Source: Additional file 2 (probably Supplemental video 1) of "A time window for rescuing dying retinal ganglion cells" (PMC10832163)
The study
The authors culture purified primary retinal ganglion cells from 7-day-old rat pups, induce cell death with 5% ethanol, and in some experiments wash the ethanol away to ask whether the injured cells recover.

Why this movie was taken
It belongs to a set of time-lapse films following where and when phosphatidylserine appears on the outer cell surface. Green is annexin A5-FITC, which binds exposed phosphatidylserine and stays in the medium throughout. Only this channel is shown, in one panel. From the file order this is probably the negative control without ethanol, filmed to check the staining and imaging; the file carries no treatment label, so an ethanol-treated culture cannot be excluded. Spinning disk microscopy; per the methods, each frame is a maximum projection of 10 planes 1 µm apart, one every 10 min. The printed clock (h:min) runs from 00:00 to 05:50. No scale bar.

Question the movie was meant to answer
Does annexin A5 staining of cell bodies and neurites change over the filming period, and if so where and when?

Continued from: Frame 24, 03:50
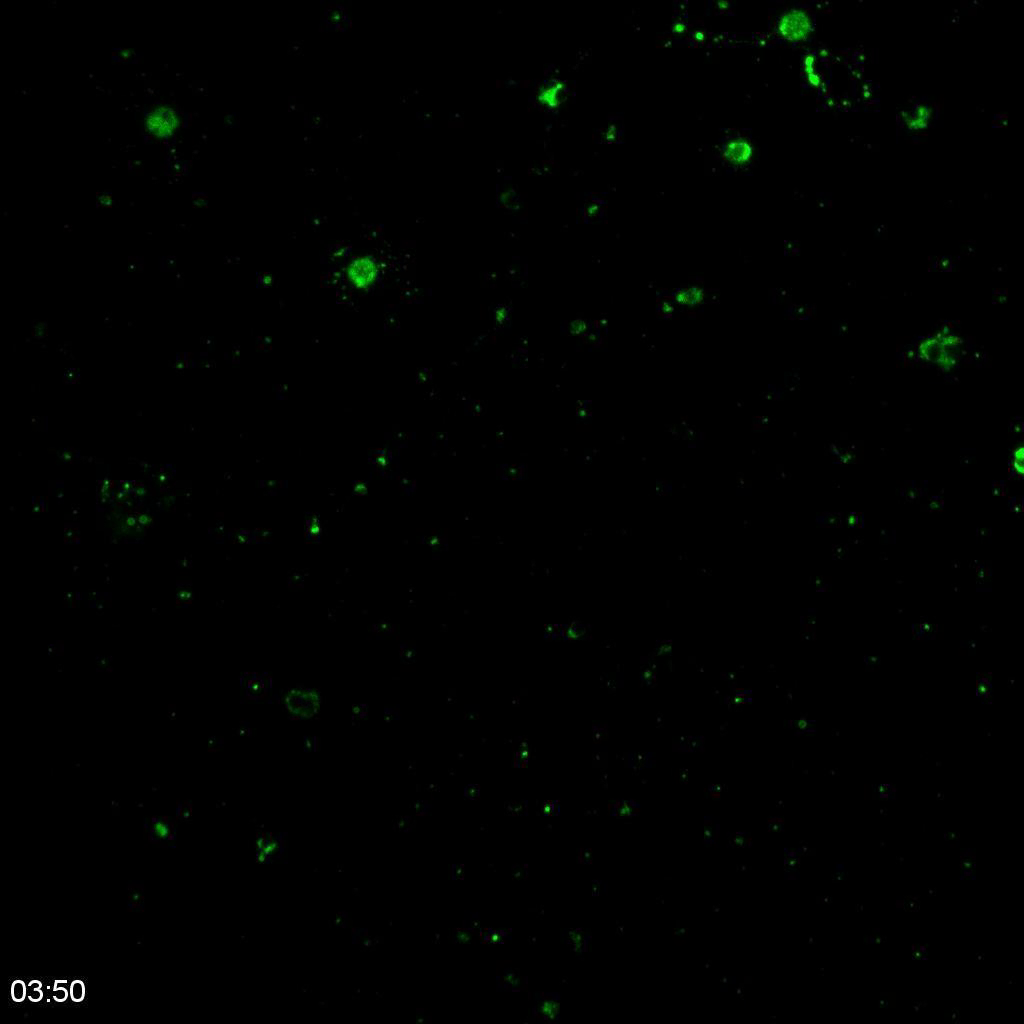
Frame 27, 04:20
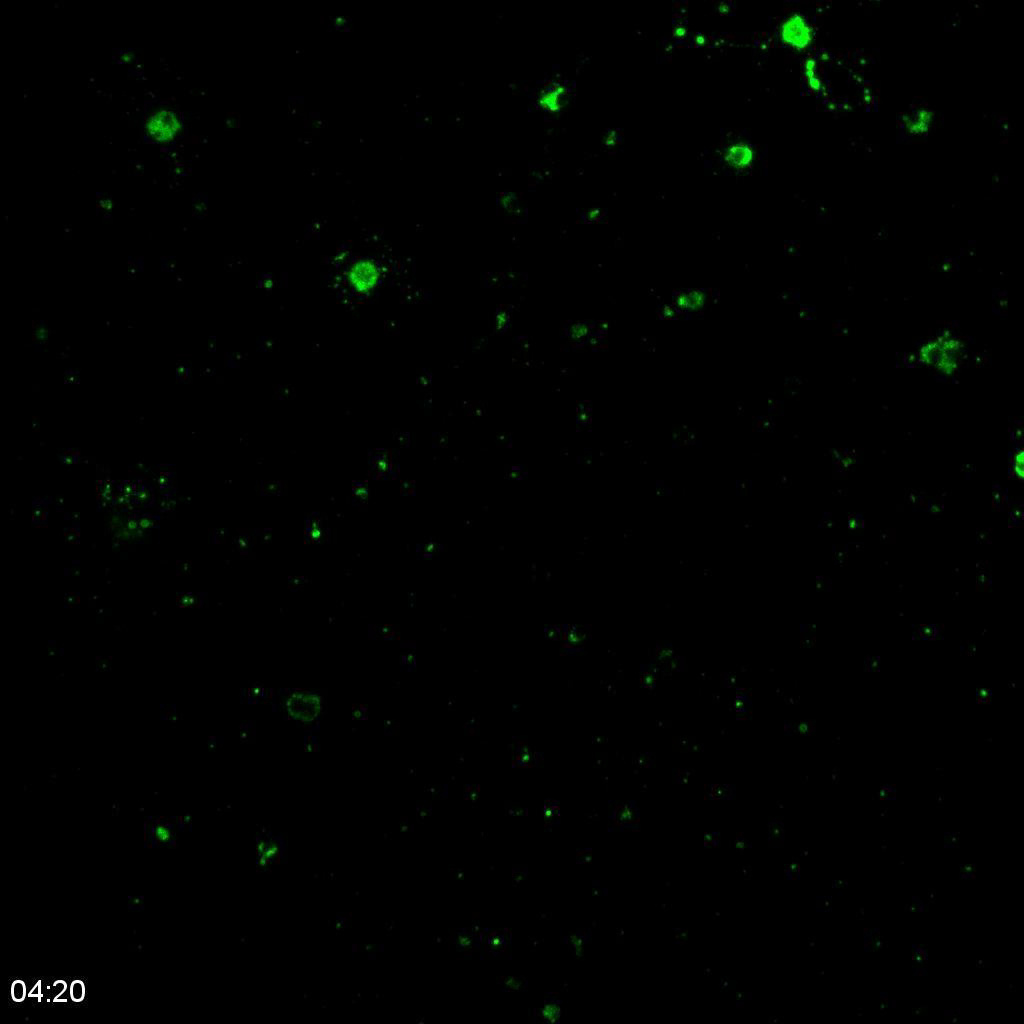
The dead neuron's soma probably loses its membrane barrier now, two and a half hours after it first exposed phosphatidylserine. It stays soft, mottled and dim through 04:10; then within one interval its mean annexin A5 signal rises by more than half, its interior becomes brighter than at any earlier time, and its round outline turns crisp and angular. Long-stained bodies brighten by only about a tenth and the neuron's own beads hardly change, so a general focus shift is not enough. Rupture would let annexin, a protein of about 36 kDa, reach the inner leaflet and internal membranes. This would fit secondary necrosis, which follows apoptosis when phagocytes are absent (PMC8720079). Collapse that packs membrane more tightly could contribute. The soma also shifts slightly back toward its severed process, so part of the gain may come from re-entering the imaged depth. Only a membrane-impermeant dye would confirm leakage.

No other soma or neurite becomes positive, and the faint middle line stays at the limit of detection. In the left patch the second round body remains fixed and slightly brighter than at 03:50, a slow local change quite unlike this abrupt one.

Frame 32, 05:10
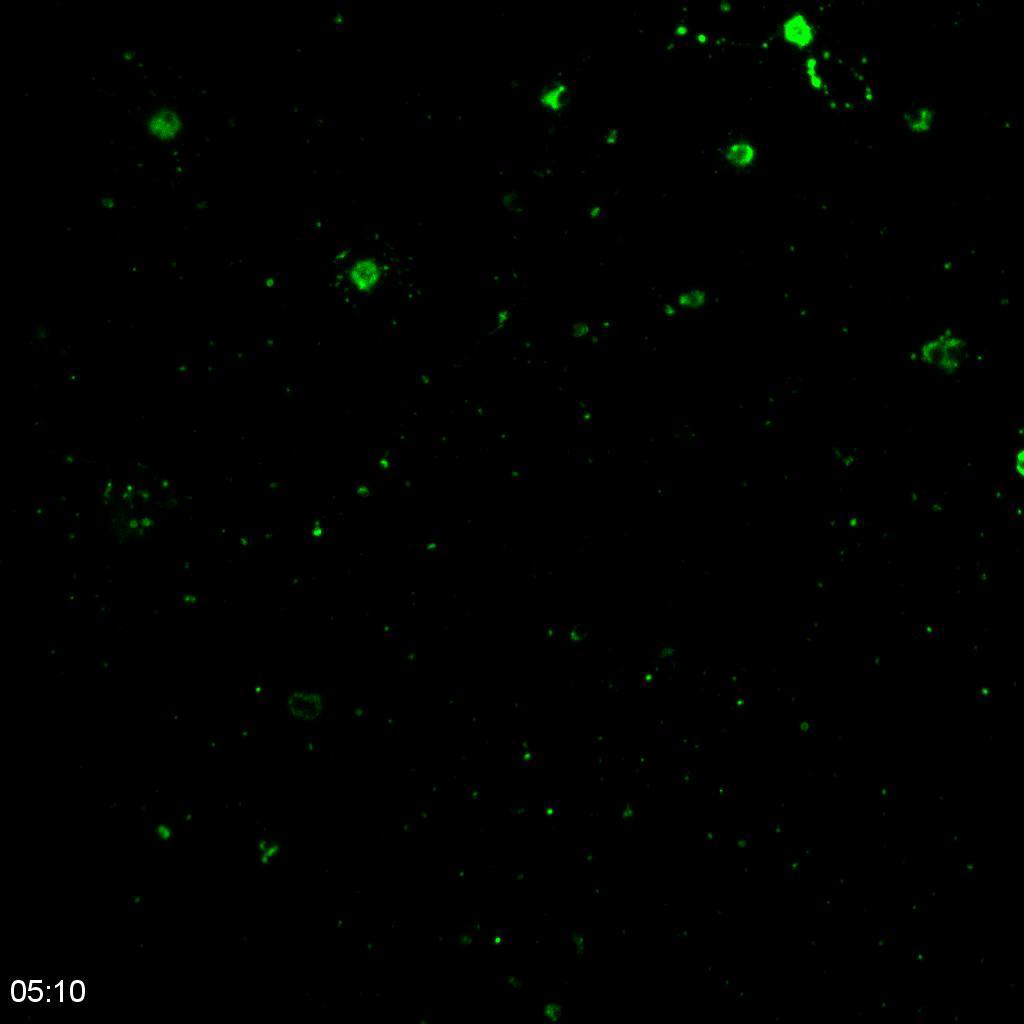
The dead neuron keeps the high annexin A5 load it gained at 04:20. Its soma stays strongly stained and compact for the next fifty minutes, with an angular outline, only a small, slightly darker centre and an almost constant total signal. This persistence rules out a momentary focus change and fits a lasting loss of the membrane barrier, although collapse that packs the membrane more tightly is still possible. The centre fills in slightly, perhaps as annexin reaches more internal membrane; the brightest part is at the display maximum, so a small continued rise could be hidden. Its severed process and neurite beads hold their positions and brightness, so the late change stays confined to the soma.

Near the middle, the faint line trailing from an older punctum is visible at 05:00 and weaker at 05:10. This fits a thin neurite or remnant close to the detection limit, not progressive exposure. No other soma visibly loses asymmetry. The second round body in the left patch stays fixed and continues its slow gain, while the haze around it does not brighten, so that change remains local.

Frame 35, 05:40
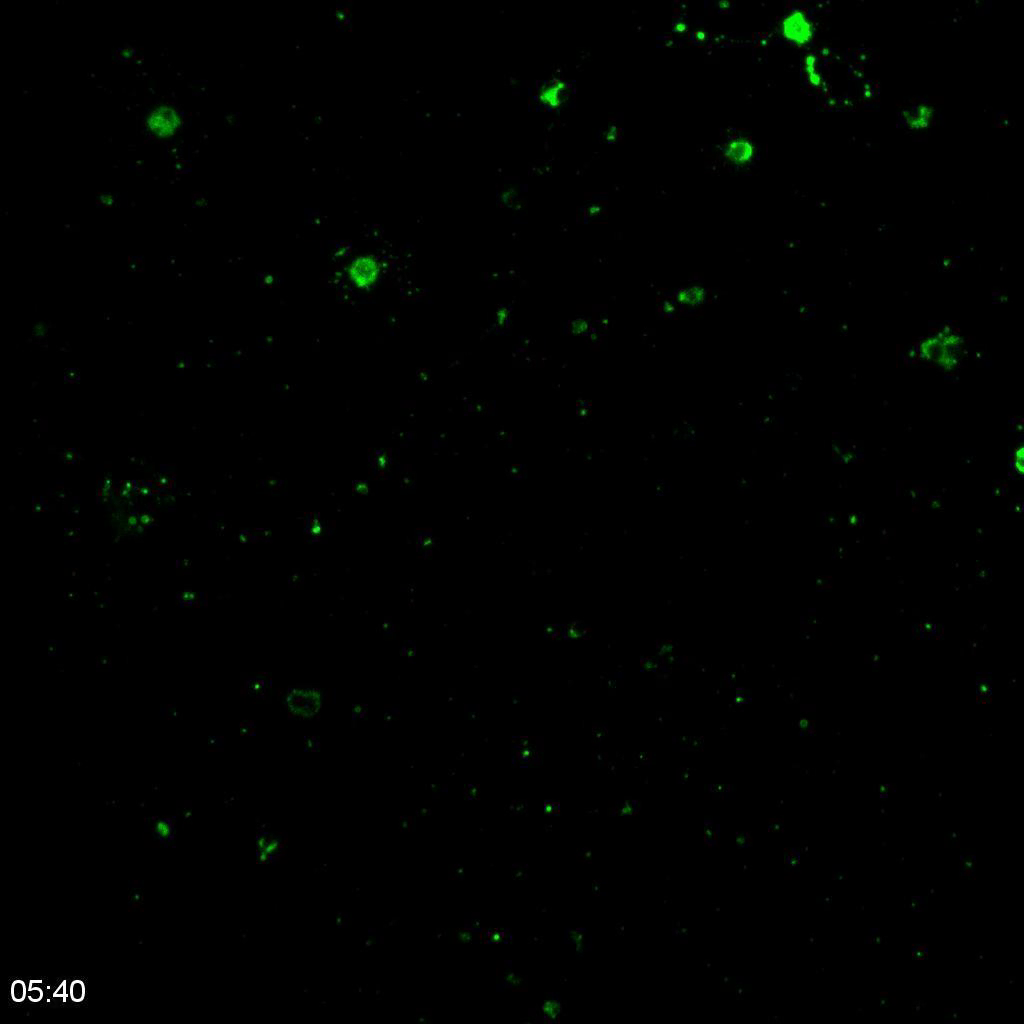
The culture goes through another thirty minutes without a second attached soma visibly losing membrane asymmetry, and no neurite gains a clear outline. The dead neuron's soma stays compact and angular at a constant total signal, and its small darker centre is now almost filled. Annexin may still be reaching internal membranes through a leaky surface, which would fit the rupture suggested at 04:20, but the change is small and part of the signal is at the display maximum. Its severed process and the beads along the former neurites keep their places, so these fragments have stayed anchored for more than three hours.

The left patch's second round body gains further and is now clearly brighter than its neighbour. It has kept its place throughout this slow rise, as a bleb or vesicle on a failing cell would.

In the lower half, a bright punctum shifts by less than a soma's width, fading at 05:20, brightening at 05:30 and fading again. It is probably a loosely tethered fragment moving in depth, not a site where phosphatidylserine exposure switches on and off. One isolated death over nearly six hours still fits an untreated culture, without proving it.

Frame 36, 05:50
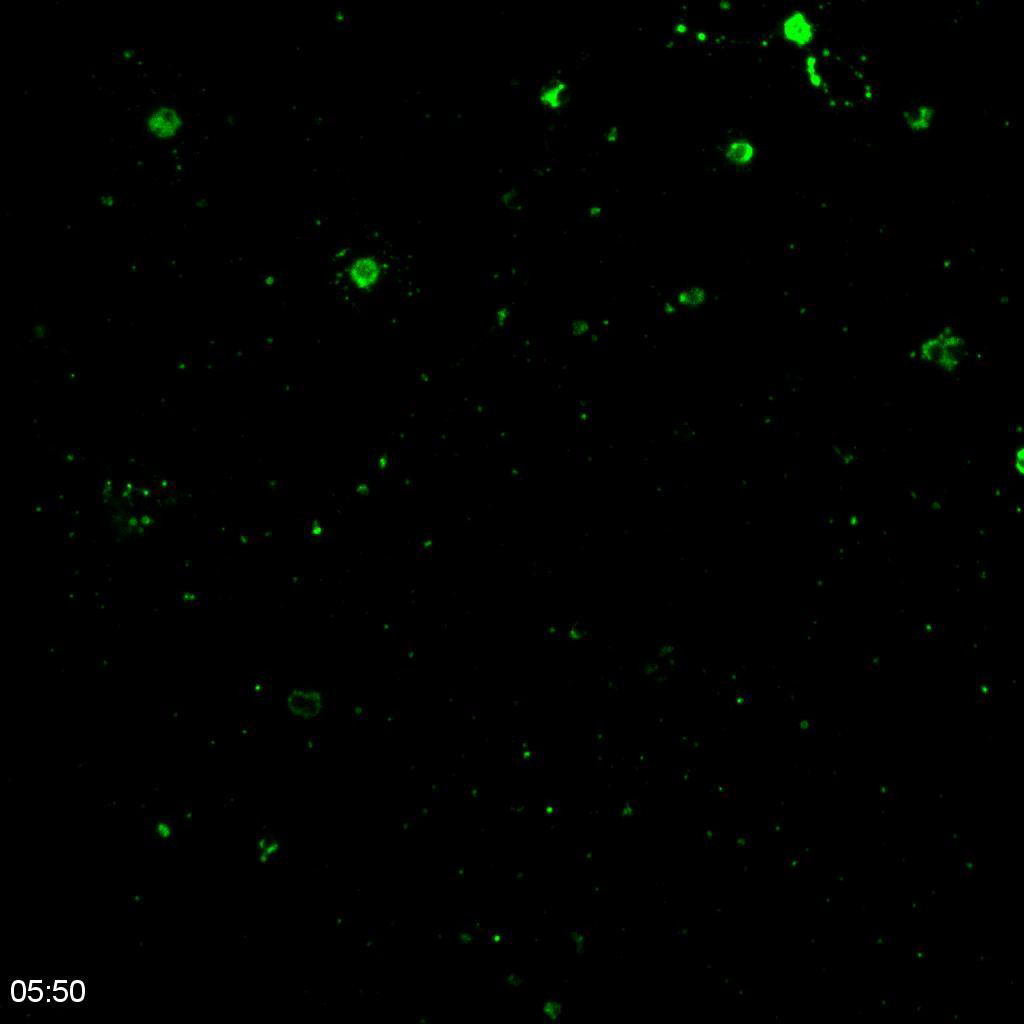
The culture ends with no further clear loss of membrane asymmetry: over these last ten minutes no new soma or neurite binds annexin A5. The dead neuron's soma stays compact and strongly stained, its severed process and neurite beads remain anchored, and the left patch and long-stained bodies hold their levels. A few small fragments shift slightly relative to their neighbours, as loosely tethered debris would.

Across nearly six hours, one attached neuron clearly turned positive. Its soma and neurites exposed phosphatidylserine within the same ten-minute interval, and its neurites beaded over the next twenty minutes. Its soma then dimmed for more than an hour and brightened abruptly two and a half hours after onset, probably as its membrane began to leak. At the left patch, a second round body rose slowly from almost nothing after 02:00, probably a bleb or vesicle on a damaged cell, without a soma or neurite becoming outlined. Prolonged annexin and imaging therefore did not cause widespread exposure here, which fits an untreated control with an isolated spontaneous death. Unstained neurons cannot be counted, so the film gives no death rate.

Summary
Healthy retinal ganglion cells hold phosphatidylserine on the inner membrane leaflet, using flippases and keeping scramblases mostly quiet; annexin A5 binds where that asymmetry, or the membrane itself, fails. From 00:00 a small set of rounded bodies, clumps and puncta is stained, probably corpses and debris from purification, and most hold their level to 05:50. Between 01:40 and 01:50 one attached neuron turns positive in soma and neurites. By 02:00 its neurites are beaded lines; by 02:10 they are separate beads, and by 02:20 the soma has rounded. The beads then stay anchored and bright, but the soma loses about two fifths of its signal between 02:20 and 03:30. At 04:20 it brightens abruptly and becomes compact and angular, probably as its membrane leaks. At the left, a faint patch holds one small round annexin-positive body at first; a second appears beside it at about 02:00 to 02:10 and brightens slowly in place to 05:50.

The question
Yes, staining changes, but mainly in one neuron. It becomes positive in soma and neurites at 01:50, strengthens and beads from 02:00 to 02:10, and its soma alone fades and then brightens again at 04:20. The left patch gains one small round body, without clear soma or neurite exposure. Most other staining is stable, focus explains the patch's early flicker, and moving fragments explain most other apparent changes. In the two companion films, whose treatment is also unlabelled, whole branched arbors turn positive after roughly three to five hours; nothing comparable happens here, which fits an untreated control without proving it. The movie answers where and when clearly for one neuron, but only partly for the culture: unstained cells are invisible, and ten-minute intervals hide whether soma or neurites lead.

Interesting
1. The elongated clump that joins the dying soma, and a few puncta within the soma's later outline, were already stained at 00:00, almost two hours before the cell turned positive. Local exposure may have come first, or older debris may have lain on the cell. In one companion film neurites are outlined well before the soma they converge on, so early exposure on neurites is plausible. Confidence is low to moderate; a membrane or cytosolic label filmed every minute would tell these apart.

2. The soma's annexin rises, falls and rises again, while the beads hold. The fall could be shed membrane or a rounded soma lifting out of the imaged depth; the second rise also fills the interior beyond any earlier level, which suggests rupture. I am sure of the three phases, moderately sure of rupture; propidium iodide should enter at 04:20, a deeper stack would test the fall, and a caspase reporter or inhibitor would test whether the first rise is apoptotic.

3. The left patch's second round body rises for more than three hours without moving or growing, and one punctum in the adjoining cluster also strengthens. A settled fragment would arrive already stained, so a bleb or vesicle on a slowly failing cell is more likely. Untreated rat retinal ganglion cells can form single blebs: 3 of 26 cells did so within two hours in another study (PMC8448818). Confidence in the gain is high, in its cause low; transmitted light and a viability dye would help.

